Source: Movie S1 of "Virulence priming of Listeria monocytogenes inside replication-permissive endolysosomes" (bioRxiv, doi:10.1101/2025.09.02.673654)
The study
The authors infect human epithelial cell lines with the bacterium Listeria monocytogenes and film live cells to study where the bacteria live inside them, either free in the cytosol or enclosed in membrane compartments, and what controls the move from one to the other.

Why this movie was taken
It belongs to a survey of several cell lines beyond the authors' main model. It shows HCT 116 cells (human colon cancer) infected with wild-type Listeria (multiplicity of infection 10 according to the matching figure). Bacteria make mCherry (orange); actin is magenta (live far-red probe, SPY650-FastAct according to the methods). No marker of compartment membranes is shown. Single panel, spinning disk confocal, maximum projection of a z-stack with 0.7 µm steps. The printed clock gives time after infection, 3 h 30 to 7 h; 31 frames, so about 7 min apart if evenly spaced. Gentamicin is in the medium during imaging. Scale bar 10 µm.

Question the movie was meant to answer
How do the number, grouping and position of the bacteria in these cells change over time, if at all, and how does the actin signal relate to them?

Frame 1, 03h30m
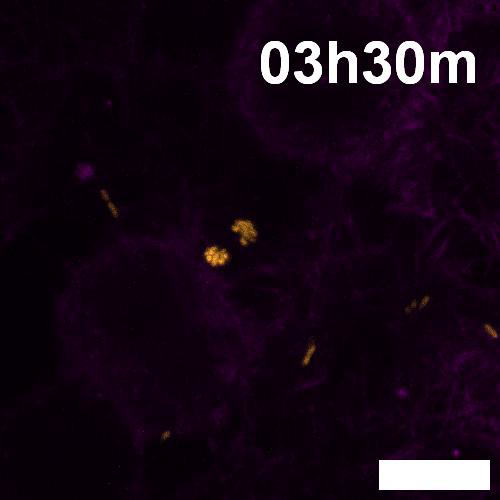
Listeria are living here inside HCT 116 colon cancer cells. From other work, Listeria enters epithelial cells mainly when its internalins engage E-cadherin and Met, and arrives in a vacuole. Listeriolysin O and phospholipases break that membrane, and in the cytosol ActA recruits Arp2/3, so host actin first coats the bacteria and then forms comet tails that push them through the cell and into neighbours. Some bacteria instead stay and replicate within a membrane compartment. Gentamicin kills bacteria outside, so growth should come from inside cells. The movie asks whether bacteria change from one lifestyle to the other, with grouping and actin as the only clues, since no membrane is labelled.

At 3 h 30, the bacteria are in two arrangements. Two tight clusters, each about 2 µm across, lie close together, and their lumpy texture suggests several packed cells; elsewhere, rods lie singly or in short end-to-end pairs that may be recent divisions. The host's actin forms a faint cortex and fibres, but no clear coat or tail marks any bacterium. Tight, actin-free packing probably means that a membrane confines the clusters, though cytosolic bacteria that have not yet recruited actin could look similar. The scattered rods could be in either place.

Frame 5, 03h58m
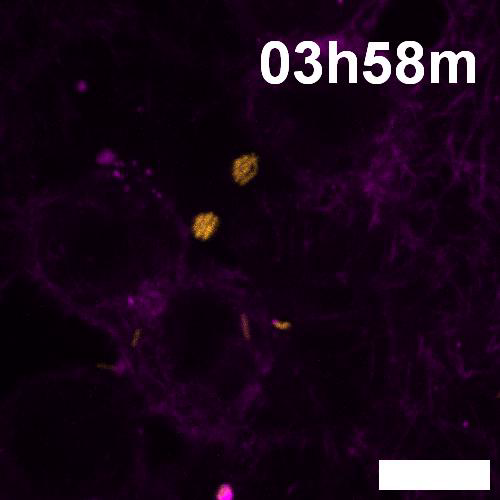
The two groups of Listeria stay together and grow while the scattered bacteria keep changing place, so the two arrangements now look like different ways of living. Each cluster remains compact for 28 minutes while its rods rearrange, at times lying side by side, and both its projected area and its mCherry signal rise by about 40%, probably replication without dispersal. Something holds them, probably a membrane, although adhesion between sister cells could do the same. The clusters also move apart, from about 3 to 6 µm, without any actin tail. Host transport or movement of the cells themselves, whose cortex is also shifting, is the likelier cause.

The single rods turn up in new places at almost every time point, too far apart in time to follow individually. By 3 h 51 one carries a bright actin spot at its side or end, and at 3 h 58 a rod nearby has one at a pole, as expected if ActA is recruiting Arp2/3 in the cytosol. Another rod overlaps actin along its length, possibly a coat. No long comet tail is visible, and the number of single rods does not clearly rise.

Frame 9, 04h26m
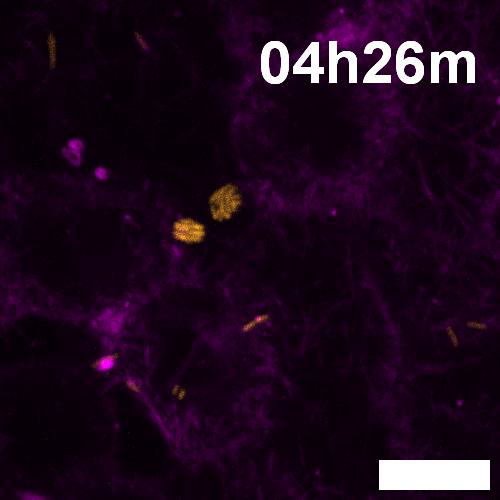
Listeria now appear to replicate in both arrangements. The larger cluster widens from about 2.7 to 3.2 µm and the other elongates as its rods align side by side, so growth is probably adding rods that stay packed. At 4 h 19 a few rods jut from the larger cluster, but it is compact again by 4 h 26: not an escape, and compatible with a flexible membrane or with adhering sisters. The clusters draw back to about 4 µm apart, still without actin tails, so their earlier separation was not a steady drift.

Among the scattered bacteria, a rod nearly 3 µm long at 4 h 12 is replaced at 4 h 19 by two hinged shorter ones, probably a division. Single rods rise from about four to nine, too fast for division alone, so some probably came from outside the imaged volume. One carries an actin spot; another stays beside a dense actin mass at the cell edge from 4 h 05, perhaps its actin cloud, perhaps a host structure overlapping it. No long comet tail is visible.

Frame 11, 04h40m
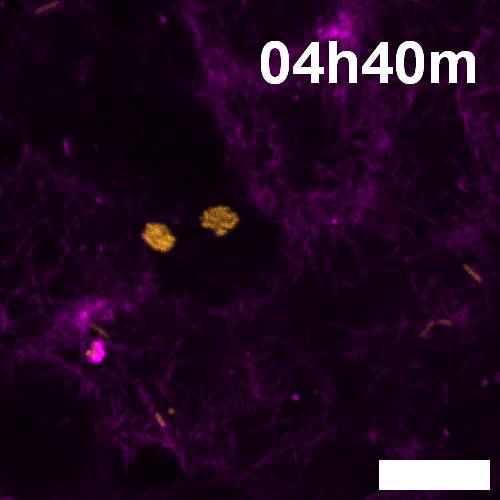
The clustered Listeria keep filling out without dispersing, so replication inside a confined group remains the best reading. The larger cluster goes from about 3.3 to 3.5 µm in length and the smaller from about 2.9 to 3.2 µm, small steps that continue the earlier trend. One rod end bulges from the larger cluster at 4 h 40, but nothing detaches. Neither cluster gains an actin coat. They stay about 4 µm apart until 4 h 33, then separate to nearly 6 µm as the smaller one shifts about 2 µm. Without a tail, and with the surrounding actin network rearranging, host-driven movement is likely.

The single rods hold at about eight, so their earlier rise was not sustained growth; rods probably also leave the imaged volume. The polar actin spot seen at 4 h 26 cannot be followed further. Elsewhere, bright actin bodies with no bacteria shrink and fade, so HCT 116 cells make such structures themselves. The dense mass that still abuts a bacterium may therefore be host actin.

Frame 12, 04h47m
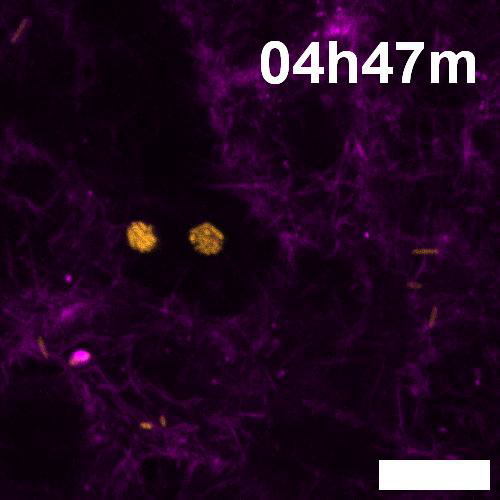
The clustered Listeria are carried along by the host cell rather than moving themselves. The smaller cluster, the bacterium abutting the dense actin mass, the mass itself and a nearby actin patch all shift about 1.3 to 1.5 µm the same way, while a bright actin patch in another part of the field stays nearly still. That fits local movement of the infected cell better than drift of the whole field. The larger cluster moves about 2 µm, partly in another direction, so it also shifts within the cell, still without a tail.

That cluster draws in its bulge and rounds up to about 3.1 µm, with rods visible along its rim; flexible confinement or sister adhesion remains likely. Neither cluster clearly grows.

The bacterium beside the actin mass keeps contact as both move and the mass turns and elongates, which favours a real association over chance overlap, though not necessarily ActA-driven assembly. Single rods again number about eight, many in new places, without long comet tails.

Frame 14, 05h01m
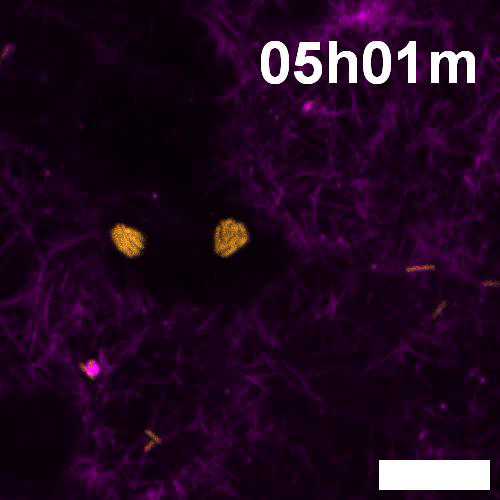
The two packed Listeria groups are being carried apart without breaking up and are still growing, which argues that whatever holds each one is strong and can enlarge with its contents. Their spacing grows steadily from about 5.9 to 7.8 to 9.2 µm, mostly as the larger group moves through the actin-poor zone, with no coat or tail. Host transport or cell deformation probably moves them. In 14 minutes the larger group's projected area rises by about a fifth and its mCherry signal by about a quarter, the smaller group's by about 10 and 5%. The larger now also exceeds its 4 h 40 area by about a quarter, so replication inside the groups probably continues. Both become more angular as their rods realign.

Single rods stay at seven to eight. One next to the dark zone's far side shifts only about 1.3 µm and lengthens from roughly 2.3 to 2.6 µm, probably growing. Tail-driven Listeria usually cover micrometres per minute (about 4 to 6 in cell extract, PMC2699634), so some scattered rods, contrary to my earlier impression, are nearly stationary. Two short rods converge into a V, so this is contact rather than division.

The actin mass rounds up while still touching bacteria. Other bright bodies appear without any, again suggesting host structures.

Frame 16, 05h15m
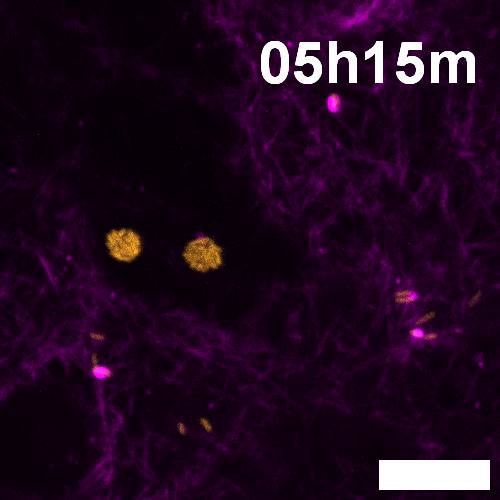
Actin is now building up densely beside several scattered Listeria, while the packed groups remain intact. By 5 h 15 two side-by-side rods share an actin patch at one end and another rod abuts a brighter one, as expected if ActA is recruiting Arp2/3 in the cytosol, though no long comet tail appears. In the actin-rich region, a body brightens over three time points and overlaps a short mCherry signal, clear at 5 h 08 and 5 h 15. It may be a coated bacterium, so I was too quick to call all such bodies host structures. The older mass, by contrast, stays bright at 5 h 08 with no clear bacterium touching it, which weakens their link.

The V-shaped pair separates to about 6 µm, then comes within about 2 µm, so its contact was transient.

The groups reverse course, from 9.2 to 7.9 to 7.2 µm apart, and round up. The smaller one's projected area and mCherry signal both rise by roughly 15%, probably further replication, while the larger barely changes. A faint actin spot at the larger group's rim at 5 h 15 is the first there. It could mark local exposure of bacteria to cytosol or merely overlap; nothing escapes.

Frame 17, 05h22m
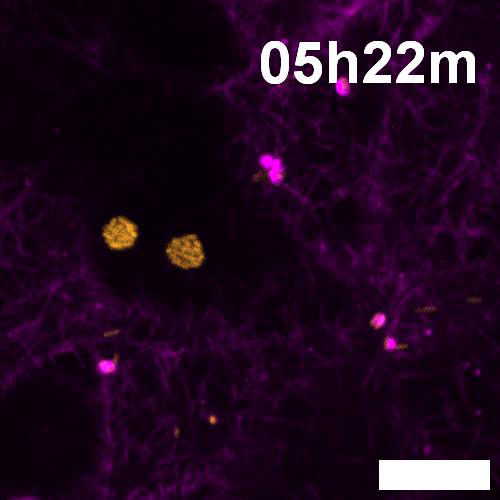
The host's actin is now concentrated around more of the scattered Listeria, while both packed groups stay bare and intact. At the border of the actin-rich region, a three-lobed actin body appears where none was visible at 5 h 15; mCherry overlaps one lobe and a dim rod lies beside it. ActA-driven assembly on a small cytosolic group could explain this, though the body may have moved in from elsewhere.

A rod with actin at one end apparently keeps it while moving about 2.6 µm, with the actin on the leading side. Tail propulsion would leave actin behind, so host carriage is likelier, unless the rod turned between time points. Nearby, the side-by-side pair is probably now the compact body in which actin overlaps most of the mCherry. The older actin mass again touches a rod, so I discounted that association too readily.

The groups draw in to about 6.1 µm apart without clearly enlarging. The rim actin spot is gone, so it gives no evidence of lasting exposure to cytosol.

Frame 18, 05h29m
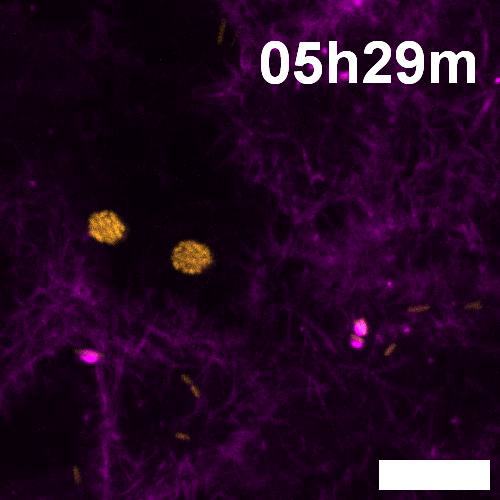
The host cell is again carrying the packed Listeria groups apart while both remain intact, with no sign yet that they are about to open. Their spacing rises from about 6.1 to 8.1 µm, mainly because the smaller group shifts about 1.3 µm in the same direction as the older actin mass, which moves nearly 2 µm. That shared motion supports local deformation of the host. No coat or tail forms on either group. Their areas rise by only about 6% in this step, but each is now about a third larger than at 4 h 40 and carries 40 to 50% more mCherry, so bacteria have probably kept replicating inside.

Actin around scattered bacteria proves short-lived or mobile. The three-lobed body and its dim rod both vanish, so they disassembled or left the imaged volume; this gives no evidence of a lasting cytosolic group. The two actin-associated bacteria now nearly touch. A bare rod lies close by, perhaps the one previously attached to actin. The older mass lies along a rod, reinforcing their association.

Two rods elsewhere move less than 1 µm, so many scattered bacteria are not tail-driven. A hinged end-to-end pair suggests recent division.

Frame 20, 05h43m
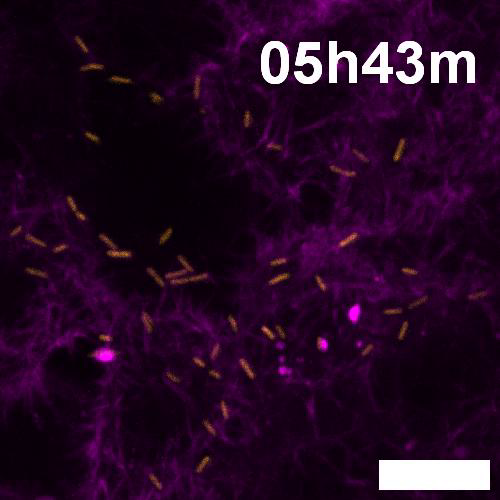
Both packed groups of Listeria have broken up within a single interval, and their bacteria are now spreading through the host. At 5 h 29 both are intact; by 5 h 36 both are gone and about 45 separate rods lie where fewer than ten did. Division cannot do this in 7 minutes, and two 3.5 µm packets could plausibly hold that many. Rupture of confining membranes, perhaps by listeriolysin O and phospholipases, fits best; sisters merely adhering would hardly all part at once. The shared timing suggests a common trigger, correcting my view that the two groups were held independently.

By 5 h 43 the count is similar, but rods reach farther into the actin-rich region. Several remain near the larger group's former site, so dispersal is uneven. Many rods outline the actin-poor zone, possibly the nucleus. Faint actin overlaps some rods, yet no tails appear; brief propulsion between time points or cytoplasmic flow could have spread them. The brightest actin bodies predate the release.

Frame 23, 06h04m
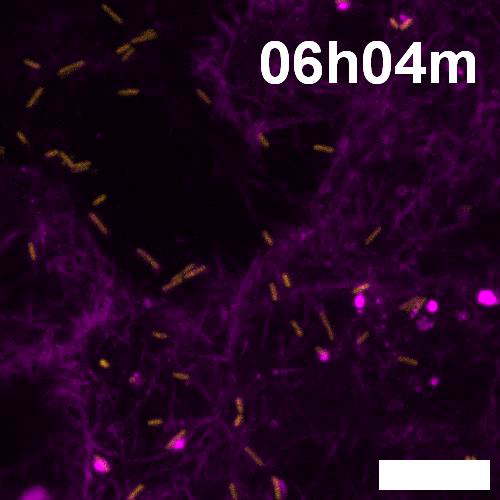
The released Listeria stay dispersed, and more of them now carry dense host actin, as expected of bacteria living in the cytosol and displaying ActA. About 45 to 50 rods are present throughout, so release was lasting but multiplication cannot be shown. Small bundles form and loosen within one or two time points; no tight packet re-forms. By 6 h 04 roughly seven bright actin bodies touch or overlap bacteria, against two or three at 5 h 43, often at one pole or side. Others lack bacteria, so some may be host structures.

No comet tail extends from them, and most rods remain bare. One actin-associated bacterium, probably the same throughout, stays within about 1 to 2 µm for 21 minutes, so actin gathering does not by itself mean propulsion. Some bare rods also keep their places along the actin-poor zone, while others scatter. That zone seems to join a neighbouring pocket by 5 h 57, making my suggestion that it is the nucleus less certain.

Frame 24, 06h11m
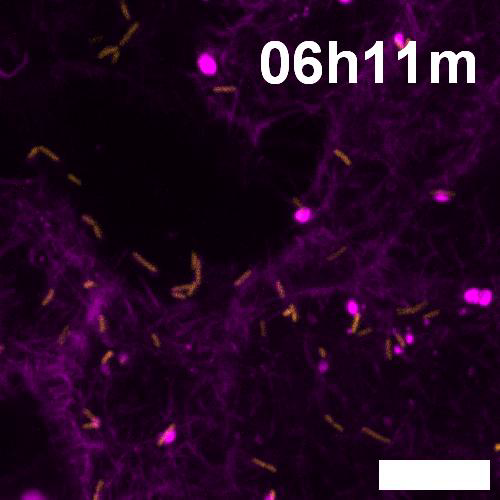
The host's actin keeps condensing beside the released Listeria, yet it still does not visibly drive them. Three bright bodies, each about 1.5 to 2 µm across, appear within 7 minutes around the actin-poor zone and in the actin-rich region. One sits at the end of a dim rod and another along a rod's side, consistent with ActA-driven assembly; the third only lies near one, so these bodies may not all form on bacteria.

Contacts differ in how long they last. One rod low in the field probably keeps its actin while shifting about 1 µm. Another body now has a rod on the opposite side from before, and a spot that overlapped a rod has shrunk and now lies just off its end. Some associations are therefore loose or brief, or actin may sometimes be left behind. No comet tail is visible.

The count stays near 45 to 50, so growth is still not shown. Rods along the zone's border largely hold position, and one bundle there opens into a hooked chain, while fewer remain on the zone's far side.

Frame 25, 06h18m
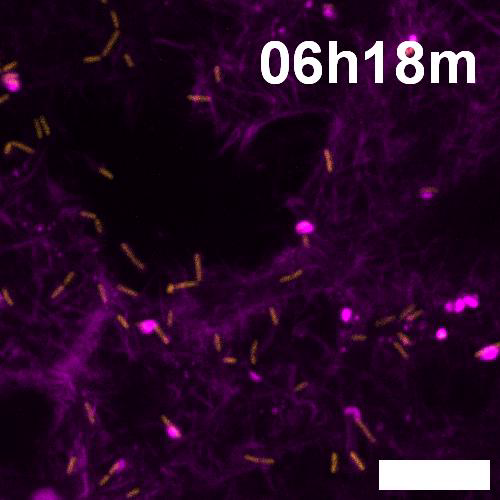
The released Listeria begin to show more polarised actin, closer to what ActA-driven assembly should produce, though none yet has a long comet tail. Three rods now carry actin at one end: an elongated patch beside the actin-poor zone, a fainter one low in the field, and a curved band about 1.5 µm long on a long rod, possibly a very short tail. Since the rods' earlier positions are uncertain, propulsion is not shown.

Other contacts again prove unequal. The bacterium low in the field keeps its polar actin and hardly moves. The body at the zone's edge now has a rod on the opposite side from before, another has lost the rod that touched it, and the large body above the zone has vanished.

Several bare rods, and one rod with its actin, shift about 1 to 2 µm the same way, so the host probably carries them. The bundle at the zone's border opens into two rods at a right angle, and other end-to-end chains persist, probably sisters. The count is near 50, not clear growth.

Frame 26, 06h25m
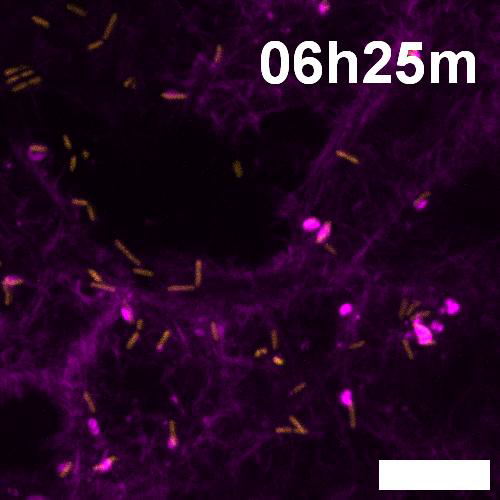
The host's actin now covers some released Listeria rather than sitting only at their ends, the stage expected between ActA recruiting Arp2/3 and tail formation. At the actin-poor zone's edge, a rod about 2 µm long is overlapped along most of its length, beside the older body. A rod above the zone carries a fainter, coat-like signal. The densest new actin, over 2 µm long, lies against a small fan of rods, with mCherry at its margins. It may have assembled there, or it may be the actin-associated bacterium that vanished from the nearby field edge.

The curved band on the long rod has condensed into a compact polar body instead of lengthening, which weakens my suggestion of a very short tail. Two other rods keep their actin while shifting only about 1 µm, so propulsion is still not evident. Many rods remain bare, and the right-angled pair barely moves. Four rods now lie side by side but loosely, unlike the earlier packets. The count stays near 50, again without clear growth.

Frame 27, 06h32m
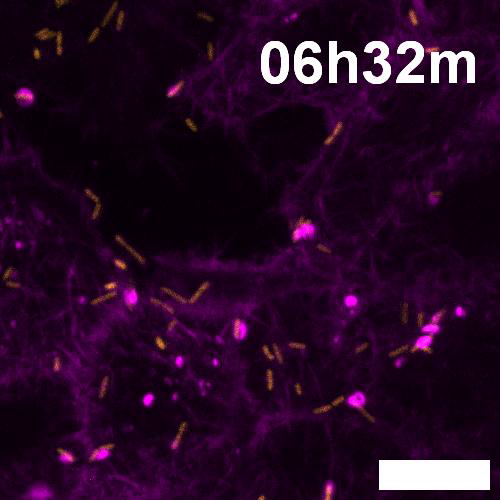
Actin around the released Listeria keeps changing shape beside bacteria that mostly stay put, so assembly still isn't becoming propulsion. The rod above the actin-poor zone moves less than 1 µm, and its coat-like actin is now brighter toward one end. This is the polarisation expected before tail formation, but no long comet tail extends. Below the zone, a rod now has dense actin along one side, perhaps the nearby rod that had only faint actin there at 6 h 25.

Low in the field, two actin-associated bacteria shift about 1 µm together, as if carried by the host, while another's polar actin fades. The body at the end of a rod becomes a ring with no obvious mCherry inside. Actin may surround a host vesicle or a bacterial protrusion seen end-on. New bodies without bacteria confirm that dense actin alone doesn't mark Listeria.

The four side-by-side rods are no longer together, so they were not a re-formed packet, while the right-angled pair stays joined and opens wider, probably sisters. The count remains near 50.

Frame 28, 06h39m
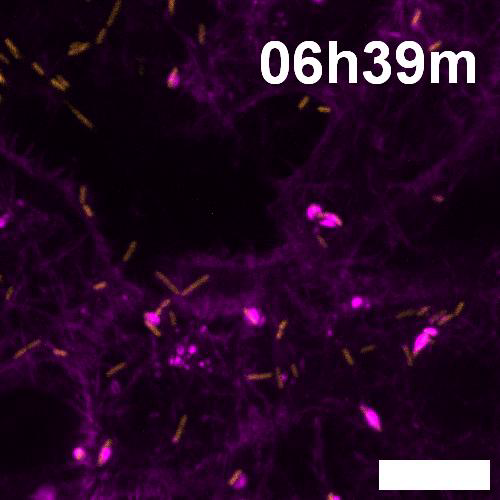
The host's actin now sheathes some released Listeria along their length, but most of the bacteria still show no sign of actin-driven movement. Near the previous ring's position there is now a dense spindle about 2.5 µm long, and mCherry runs through its whole length and shows at both tips. This is therefore an actin coat around a complete rod, not a tail behind one. It may be the rod that ended at the ring, which has a similar length and tilt and has shifted only 1 to 2 µm, so actin first gathered at its end may have spread along it, but the link between time points is uncertain.

Elsewhere, actin gathers without lengthening. The rod above the actin-poor zone moves only about 1 µm as its actin condenses further at one end. At the zone's edge, two bodies are again distinct, as at 6 h 25, with mCherry between and beside them, so the single body at 6 h 32 was probably both of them overlapping. A cluster of small actin spots without bacteria brightens below the zone, so host structures contribute too.

The V-shaped pair stays joined, and one arm looks about 25% longer, too much for 7 minutes' growth, so it probably tilted. The count remains near 50.

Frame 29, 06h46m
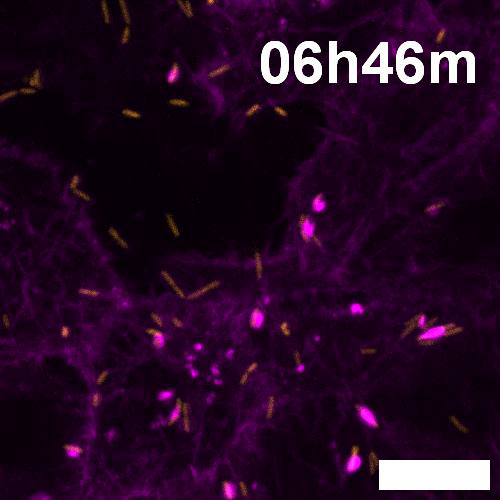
The host's actin still does not visibly drive the released Listeria: some of the bacteria with the densest actin hardly move. The coated rod inside the spindle shifts only about 0.4 µm and does not lengthen, with mCherry still running along it, so actin spread over the whole surface is not propelling it. Without actin confined to one end, little net push is expected. In extracts, bacteria with more polar ActA move faster (PMC2699634). The actin-associated rod above the actin-poor zone also holds nearly still. Bare rods near it are rearranging, and one now overlies the zone's interior, probably carried by cytoplasmic flow or host deformation. Actin could also anchor the rods it surrounds, but nothing here tests that.

At the zone's edge, the two actin bodies move from about 1.6 to 2.4 µm apart, each with mCherry beside it, so two bacteria probably hold separate actin. The elongated body among the fanned rods turns to lie alongside them. Small actin spots without bacteria spread apart, again probably host structures.

The V-shaped pair stays nearly joined and opens slightly. The count shows no clear rise, and no packet re-forms.

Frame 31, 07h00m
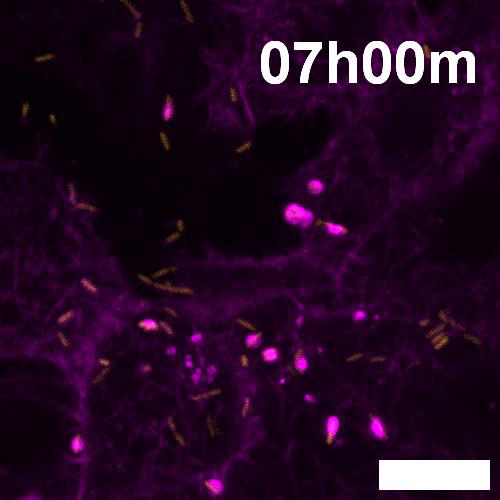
The host's actin is thickening around several Listeria at the actin-poor zone's edge, while bacteria elsewhere lose it. Two compact bodies there become three by 7 h 00. The largest is about 2.5 µm across, two now have dim mCherry near the centre, as if actin encloses a bacterium, and the third lies along a rod, perhaps the formerly bare neighbour. By contrast, the dense actin among the fanned rods shrinks at 6 h 53 and is gone by 7 h 00, leaving those rods bare, so it disassembled or left.

Low in the field, one bacterium apparently travels about 4 µm in two steps with actin leading, contrary to tail propulsion. Bare rods regroup rapidly within the zone, suggesting a fluid space; without a membrane marker, I can't confirm it is cytosol.

One arm of the V-shaped pair becomes two hinged rods, probably a division, yet the total remains near 50. The movie thus ends with abrupt dispersal of both packets at 5 h 36, followed by uneven actin recruitment and no long comet tails.

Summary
Listeria lived in these HCT 116 cells in two ways: as tightly packed groups and as scattered rods. From 3 h 30 to 5 h 29, two actin-free packets, probably enclosed by membrane, grew steadily from about 2.2 to 3.5 µm in mean width while their mCherry signal tripled. That fits continuous replication, doubling roughly every 70 to 80 minutes by signal; in LoVo cells, Listeria in such vacuoles doubles in about 100 minutes (PMC7580998). The packets moved together and apart without tails, probably carried by the host, while about four to nine rods were visible elsewhere. Both packets were intact at 5 h 29 and gone at 5 h 36, replaced by about 45 separate rods. Total mCherry in the field hardly changed, and division cannot do that in 7 minutes, so the packets released their bacteria, most likely through membrane rupture. Listeriolysin O and phospholipases are the known candidates, untested here. The rods stayed dispersed at about 45 to 50 until 7 h. Dense actin bodies became more common beside bacteria, from two or three at 5 h 43 to about ten by the end. This fits cytosolic ActA recruiting Arp2/3, but many rods stayed bare, some bodies had no bacteria, and no long comet tail appeared.

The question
The movie answers clearly for number, grouping and position. Two compact groups persist and grow from 3 h 30 to 5 h 29, then disperse by 5 h 36. At 5 h 43 the rods are spread widely, and no packet re-forms by 7 h 00. For actin it answers partly. The packets lack lasting actin, whereas some released rods gain polar actin or a full coat (6 h 25, 6 h 39, 7 h 00), although a few scattered rods already had it before release. A move from compartment to cytosol is the best reading but remains inferred, because no membrane is labelled, rupture falls between frames, and this is one field.

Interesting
1. Two packets, about 8 µm apart at 5 h 29, open within one interval. A host-wide trigger, a connection between compartments, or one rupture provoking the other could synchronise them; coincidence is possible. In another movie of this study, in LoVo cells, a cytosol-exposure reporter lights up two neighbouring packets one after the other within a few minutes, so near-simultaneous opening is not unique to this field. Moderate confidence in the timing, low in the cause. Film many cells every few seconds with LAMP1 and galectin-3 reporters, and compare listeriolysin O and phospholipase mutants.

2. Released rods spread up to about 20 µm from the packets by 5 h 43 without visible tails. Host flow, expansion of a shared fluid space or brief propulsion could carry them. The spread is certain, the mechanism is not. Track ΔactA bacteria and inert cytosolic beads at high speed.

3. Actin gathers into compact bodies or coats whole rods, and several bacteria with them barely move. ActA may assemble actin over the surface without becoming polar enough for propulsion, or the host may trap bacteria, perhaps with septins. Moderate confidence in the pattern, low in the cause. Compare ΔactA bacteria, inhibit Arp2/3, and label ActA, septins and membranes.

